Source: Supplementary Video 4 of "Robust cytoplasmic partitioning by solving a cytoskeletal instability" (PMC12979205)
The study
The authors use undiluted cytoplasm from crushed Xenopus laevis eggs, which forms compartments organised by microtubule asters without cell membranes between them, together with theory and live embryos, to test what sets how the boundaries between compartments behave over time.

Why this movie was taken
It compares drug-treated and untreated extract in one sample. Extract able to cycle, in a thin layer under oil, received a mixture of cycloheximide (blocks cyclin B1 translation; used to arrest the cell cycle in interphase) and GFP-NLS, injected in a corner. Left panel: microtubules (in the methods, labelled tubulin). Right panel: GFP-NLS, marking where the injection was made; it can also label nuclei. The caption says 'right' for both channels; the printed labels give this layout. The authors drew the yellow dashed line: the side to its right is the one the drug diffuses into, the side to its left is the rest of the sample. Spinning disk confocal; clock 0 to 206 min; scale bar 1000 µm; frame interval not stated.

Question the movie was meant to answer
How do the microtubule asters and compartments behave over time on the drug side of the line, compared with the other side?

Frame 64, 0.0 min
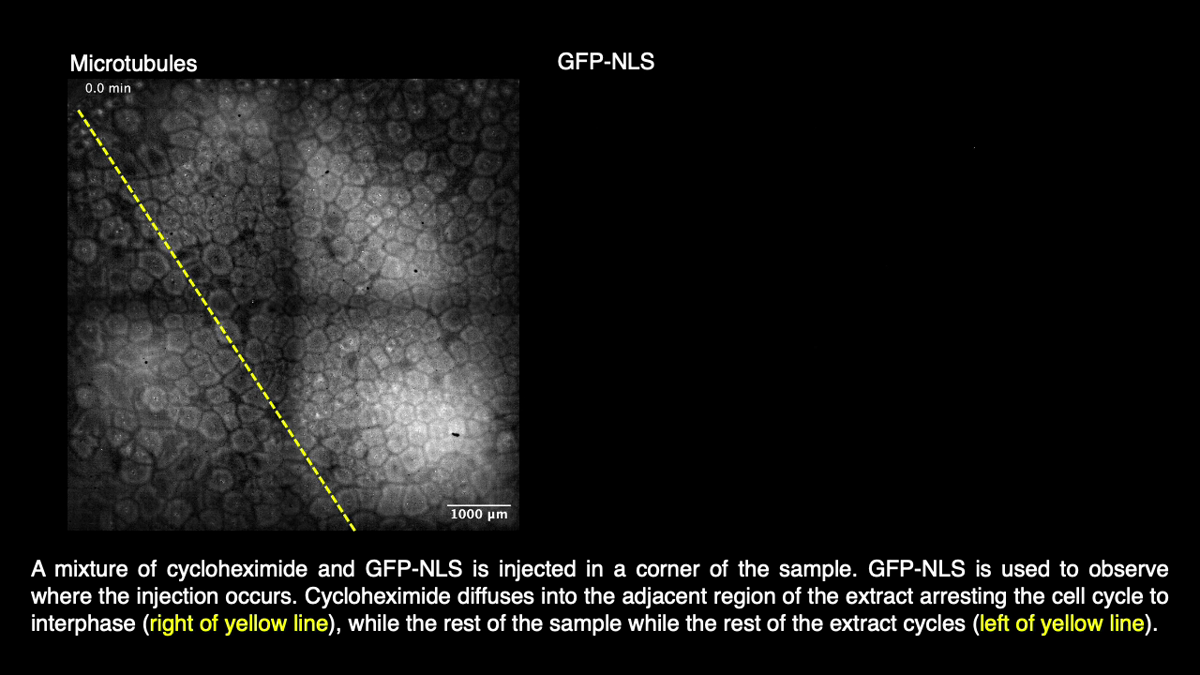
The cytoplasm has already organised itself into a sheet of microtubule asters, each holding a compartment with no membrane around it. From other work in egg extract, asters grow outward by microtubule nucleation and polymerisation, often from centrosomes, while dynein moves organelles inward. Where neighbouring asters meet, their microtubules are limited locally, leaving a boundary. Normally newly made cyclin B1 activates Cdk1, mitosis takes the interphase asters apart, and cyclin destruction lets them regrow, often from duplicated centres, so the pattern is periodically reset.

Cycloheximide should remove that reset by blocking cyclin B1 synthesis. The experiment asks whether boundaries hold when interphase is prolonged or whether asters invade and merge, with cycling cytoplasm in the same sample as the comparison.

At time zero both sides look interphase-like: tubulin-rich domains a few hundred micrometres across are separated by tubulin-poor borders. To the right of the line many are closely packed polygons; to the left several are rounder with wider gaps, so the sides are not perfectly matched at the start. The broad bright and dark patches are probably uneven illumination between stitched tiles. GFP-NLS is essentially undetectable, so neither the injected mixture nor labelled nuclei can be seen yet, and no drug effect can be inferred.

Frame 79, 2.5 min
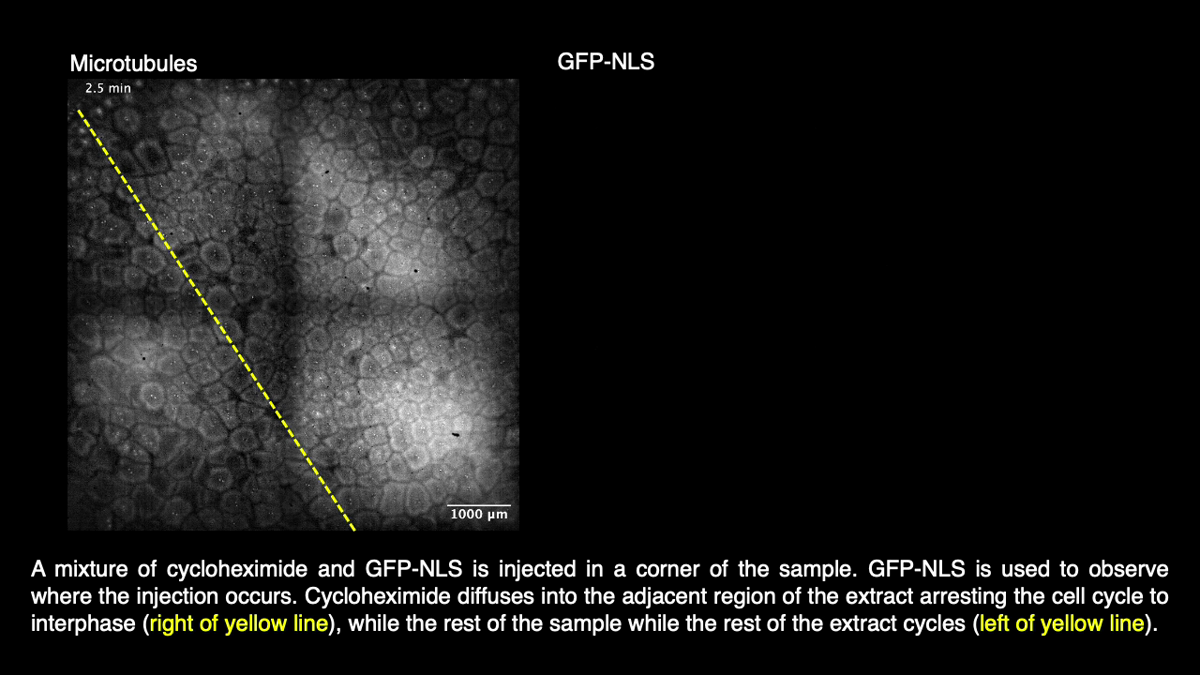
The extract is entering mitosis before any drug is visible. Over these 2.5 minutes the asters keep their territories while their centres change: small tubulin-rich points, often one or two per compartment, sharpen and multiply, most clearly to the right of the line, and by 2.0 to 2.5 minutes a few beside the line have drawn out into short bars. The points are probably centrosomes or compact arrays around them, and the bars probably the first spindles. In cycling egg extract, rising Cdk1 activity shortens interphase microtubules while centrosomes nucleate more strongly, which fits both changes; a small change in focus could sharpen points but would not make bars.

The tubulin-poor borders persist across most of both sides, with no clear invasion or fusion, and fade first around the earliest bars. GFP-NLS remains undetectable, so there is still no sign that the injected mixture has arrived. The change on the future drug side is therefore the extract's own cycle continuing, not a response to cycloheximide. Cyclin B1 already made could still carry this region into mitosis.

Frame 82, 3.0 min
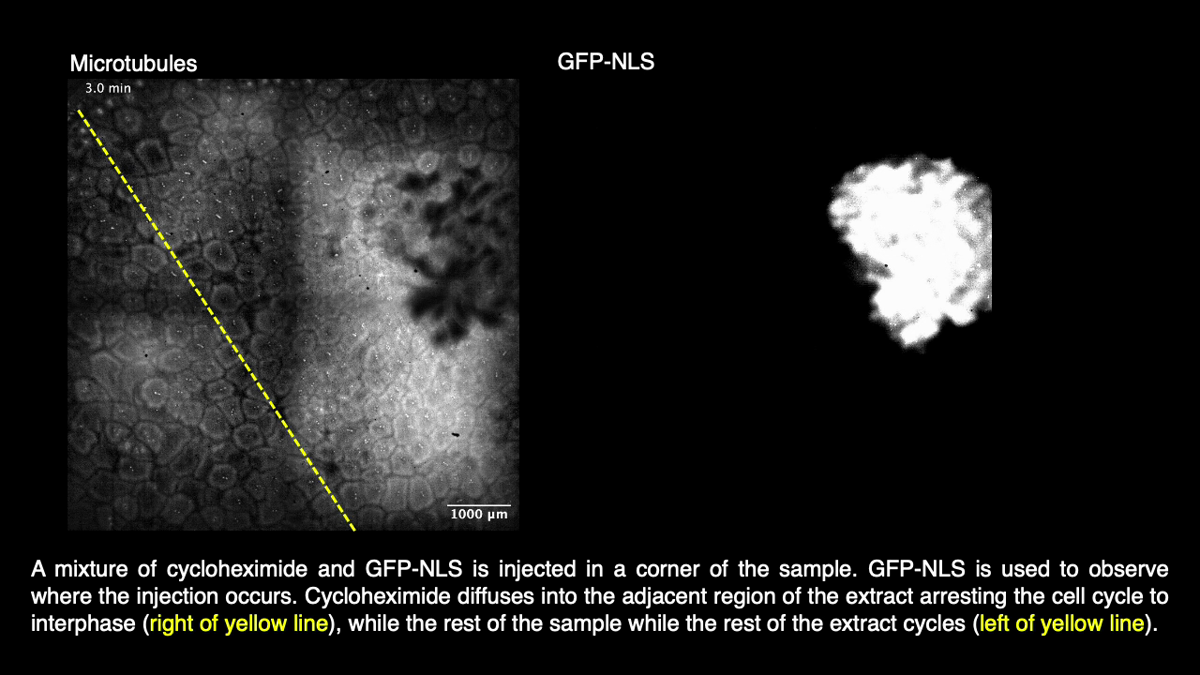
The injected mixture has now entered the extract and physically displaced cytoplasm on the drug side. GFP-NLS fills a lobed patch about 2.5 by 3 mm, reaching the edge of the field, and tubulin drops out in matching dark lobes. A protein this size would diffuse only tens of micrometres in half a minute, so the patch was made by injection flow, perhaps fingering between the stiffer asters. The tubulin loss is therefore probably displacement or dilution, as cycloheximide does not depolymerise microtubules.

Away from the patch, borders blur across much of the drug side, and short tubulin-rich bars appear near the line, on both sides of it. These are probably early spindles, strengthening the reading that the extract is entering mitosis on existing cyclin B1. Cycloheximide, though small, would probably need tens of minutes to diffuse the 2 to 3 mm to the line, so these changes are not yet arrest.

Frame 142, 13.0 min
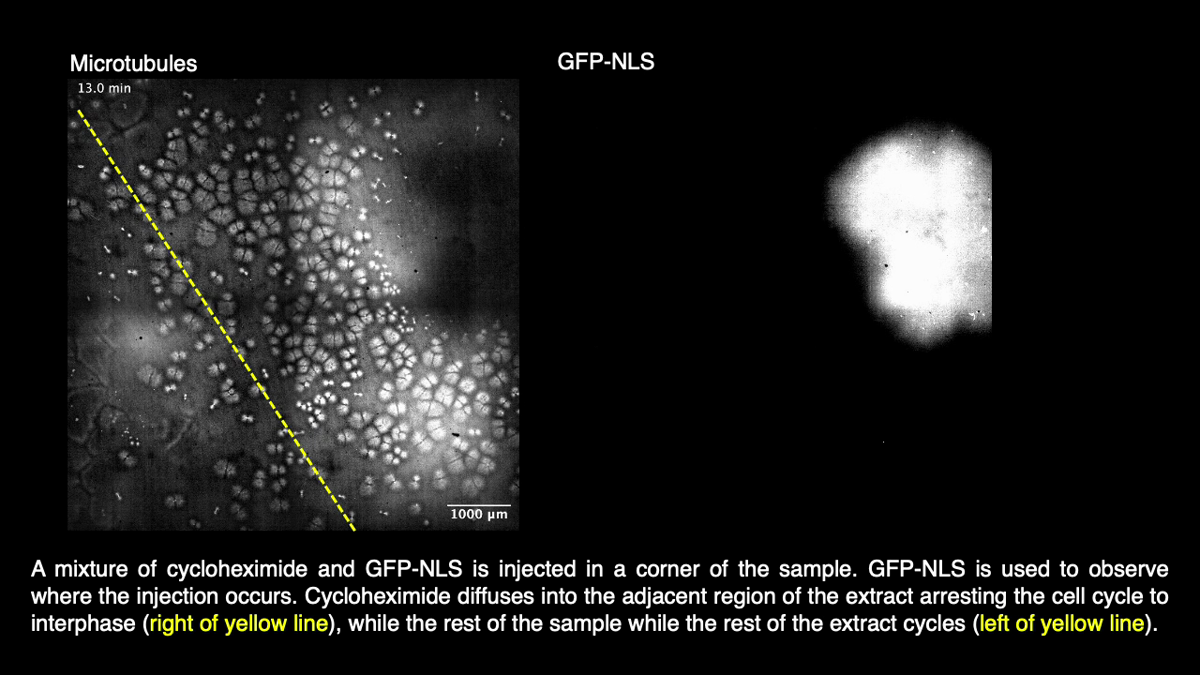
Most of the drug-side cytoplasm has passed through mitosis and is re-entering interphase. As the interphase asters fade, the short bars become distinct near the line by about 4 minutes and across most of the drug side by 6; the first pairs of tubulin-rich spots separate by 8, and from 9.5 minutes many swell into twin asters up to roughly 300 µm across. This sequence confirms that the bars were spindles. Cyclin B destruction probably lowered Cdk1 activity and let microtubules regrow from separated centres, a step that needs no new cyclin synthesis, so cycloheximide would not prevent it.

A tubulin-poor seam already divides many sister pairs, and crowded neighbours are beginning to meet, so new boundaries are forming. Cytoplasm just across the line does the same. Timing varies across the sample: beyond the patch, near the edge of the field, some spindles are still intact at 13 minutes, and farther left many structures are small or bar-like while some old interphase borders have only just dissolved. The line does not yet mark a drug effect.

GFP-NLS lobes blur together, and the patch spreads by roughly 400 µm toward the top edge but hardly elsewhere, so flow adds to diffusion. Asters beside the patch are small, perhaps because they are delayed or diluted.

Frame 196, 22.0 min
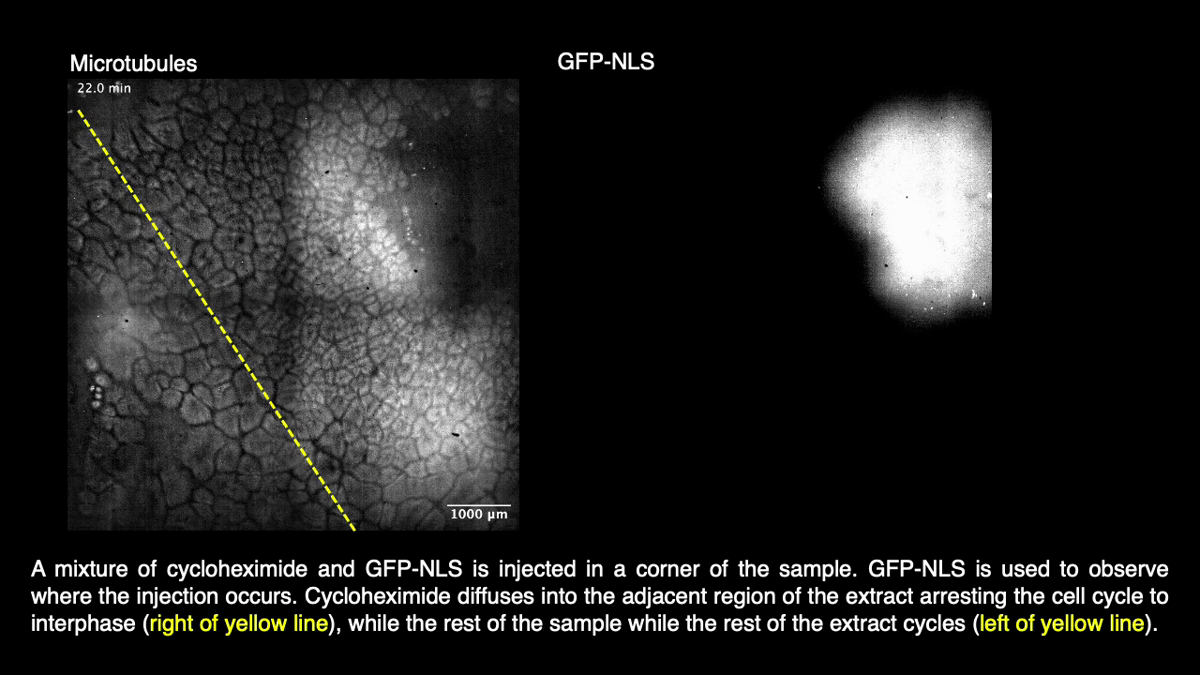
The new asters have grown until they meet, and the cytoplasm is again a nearly continuous sheet of compartments. Most of the filling occurs between 13 and about 17.5 minutes: isolated twin asters broaden, gaps close, and seams between sisters join the borders between neighbours. Afterwards the network mainly refines, and sister seams split the sheet into smaller polygons. Growth probably slows because microtubules are limited where asters touch, while tubulin spreads over a larger area.

Both sides of the line now have tubulin-poor borders, with no obvious invasion. Compartments are larger on the left, probably reflecting fewer aster centres rather than drug action. A far-left cluster remains compact and bright, evidently later in the cycle. This interphase starts the test: the left should enter mitosis again, the right should not if cycloheximide has spread.

The GFP-NLS patch and a speck within it shift by roughly 400 to 500 µm toward the top edge, and the sheet left of the line moves the same way, so slow bulk flow, as well as diffusion, is still moving the injected material.

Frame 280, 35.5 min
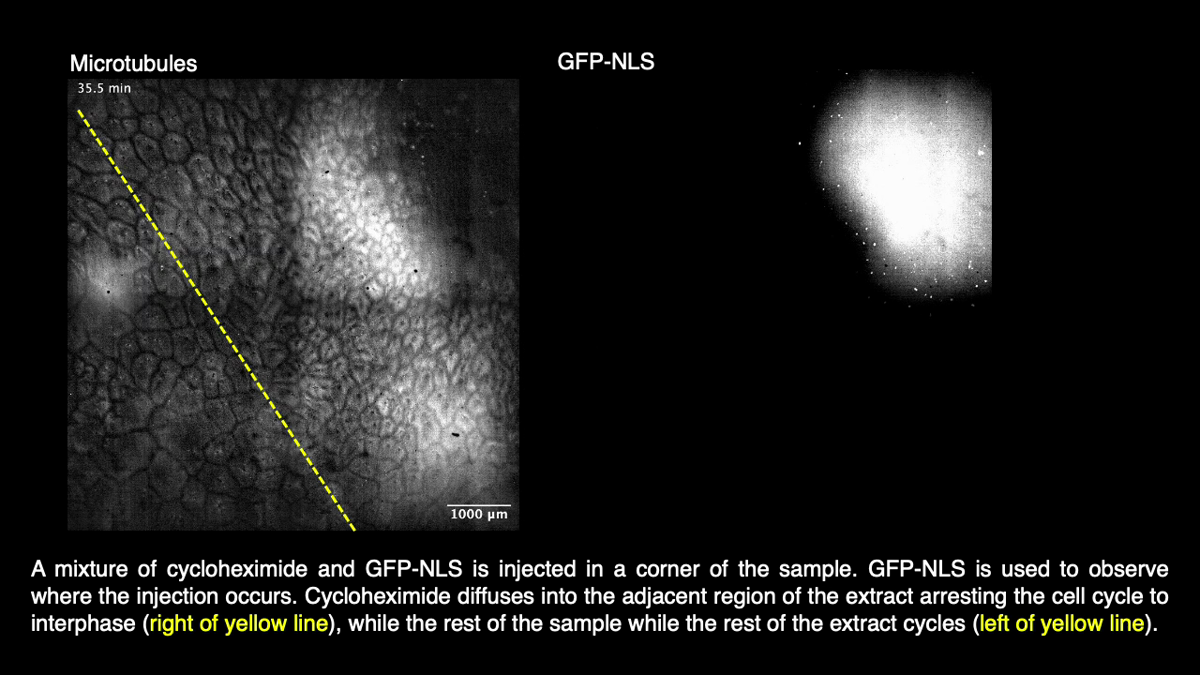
The compartments stay in interphase, and nuclei beside the injection are now importing GFP-NLS. From about 26 minutes, discrete puncta accumulate around the lower and left rim of the patch, growing brighter and more numerous to 35.5 minutes. Their spacing, similar to that of nearby compartments, suggests reformed nuclei with working envelopes and importin-driven import. Some lie just beyond the visible front, where they reveal dilute protein; cycloheximide, a much smaller molecule, has probably spread farther.

Tubulin-poor borders persist across most of both sides, without clear wholesale invasion, though they blur in places at lower right on the drug side. Many drug-side compartments lengthen, perhaps because flow shears them: the patch and the cytoplasm beside it move roughly another 200 to 300 µm toward the top edge, and a tubulin-rich area on the left drifts the same way.

The compact far-left cluster is gone by about 24.5 minutes, probably because its asters expanded or dispersed. Neither side shows a new wave of spindles, so arrest cannot yet be distinguished from ordinary interphase.

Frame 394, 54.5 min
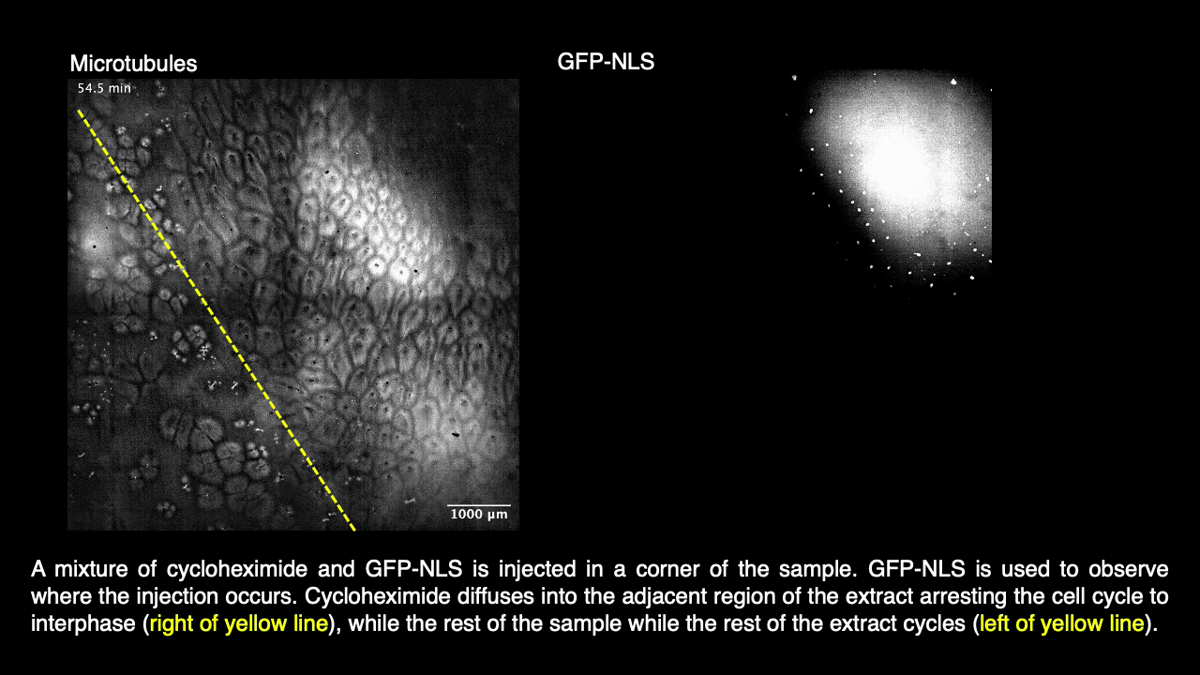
The two sides now part ways: most cytoplasm left of the line goes through another mitosis, while most of the drug side stays in interphase. On the left, paired tubulin-rich spots appear from about 39 minutes and short spindle-like bars by 41, about 40 minutes after the first ones; the sheet of asters then fades patch by patch. From about 48 minutes spots separate, and by 51.5 to 54.5 some, notably at lower left, have swollen into clustered asters separated by fresh seams, while others remain small, so timing still varies. Mitotic clusters also lie right of the line near its upper end, and spindles form as much as 0.9 mm beyond it near its lower end, so it only approximates where the drug acts.

Beside the injection, nuclei keep brightening with GFP-NLS and stay discrete, implying intact envelopes and continued import. This now supports arrest, probably because cyclin B1 cannot be resynthesised.

The arrested compartments keep their borders, and their typical spacing has hardly changed since 35.5 minutes, so merging is not yet evident. Dark centres are now obvious in many of them, probably nuclei excluding tubulin. The sheet keeps drifting toward the top edge, by about 400 µm near the injection, which continues to stretch the compartments there.

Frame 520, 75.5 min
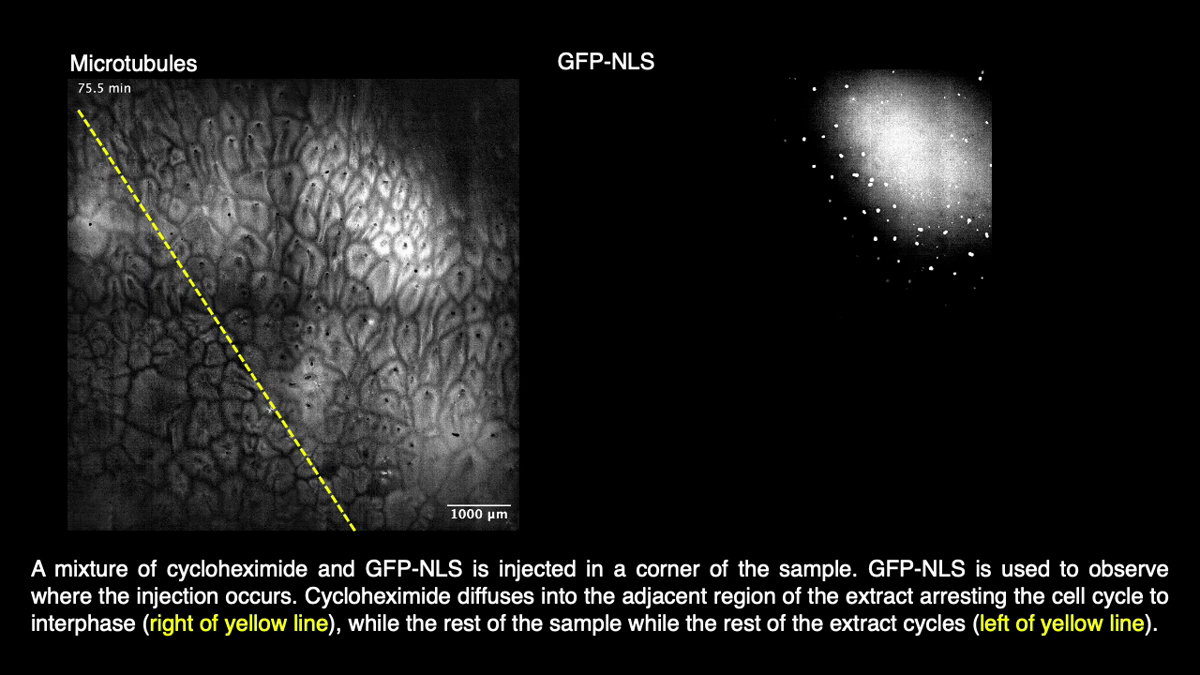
The left side completes its second visible mitotic exit and rebuilds its compartments, while most of the drug side remains in its older interphase. By about 65 to 68 minutes, most compact clusters have grown into asters that meet their neighbours, leaving many small polygons at lower left. Mitosis has thus redrawn the left-hand boundaries again. Cytoplasm nearest the drug divides late: clusters along the line finish around 70 minutes, and right of its lower end twin asters fill out by about 70 while one spindle, nearly 1 mm beyond the line, only forms at about 69 and separates by 75. This graded delay fits a falling dose of cycloheximide, although no drug signal is imaged.

On the arrested side, borders are becoming less complete: just right of the line's lower half, several dark centres now share one tubulin-rich area with faint seams between them. This suggests asters are starting to merge, though defocus could hide borders, and many remain elsewhere.

GFP-NLS nuclei brighten and appear larger, consistent with sustained import, and they coincide with the dark centres in the tubulin channel, so those centres are nuclei. A few at the patch's lower-left rim draw close together, as dynein-driven aster fusion could do, although the whole group also drifts roughly 350 to 400 µm toward the top edge. The diffuse patch dims, probably through spreading, outflow or bleaching.

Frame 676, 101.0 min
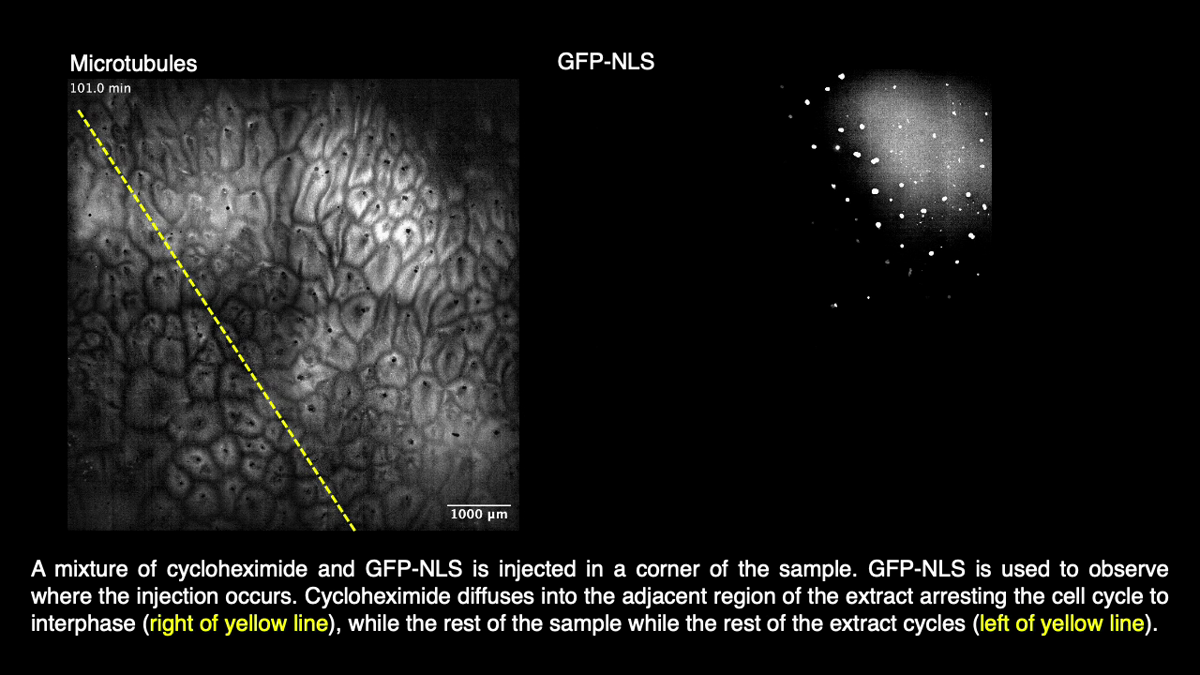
The arrested drug-side cytoplasm is now coarsening: asters appear to be merging, bringing their nuclei together. At the injection's lower-left rim, two pairs of GFP-NLS nuclei are already in contact by about 79 minutes, and a third pair, roughly 220 µm apart at 75.5, touches at about 98 and can no longer be separated at 101. This is relative movement, on top of the group's roughly 300 µm drift toward the top edge. Just right of the line's lower half, where several nuclei shared one tubulin-rich area, two of them, nearly 300 µm apart at 75.5, stream toward each other and form a single dark body by about 95 within one common outline. Dynein pulling along microtubules that cross a failed border is a probable cause, though flow could help.

Many borders persist elsewhere, so fusion is local and gradual. One nucleus inside the patch flares at about 88 minutes, becomes a GFP-NLS cloud by 90 and is gone by about 93, as if its envelope had ruptured.

Left of the line, most asters stay in interphase and expand into larger, rounder compartments with broad tubulin-poor borders, so coarsening also occurs in a long interphase there. Only in the corner farthest from the injection do small clusters of bright tubulin spots appear, from about 98 minutes, probably the start of another mitosis.

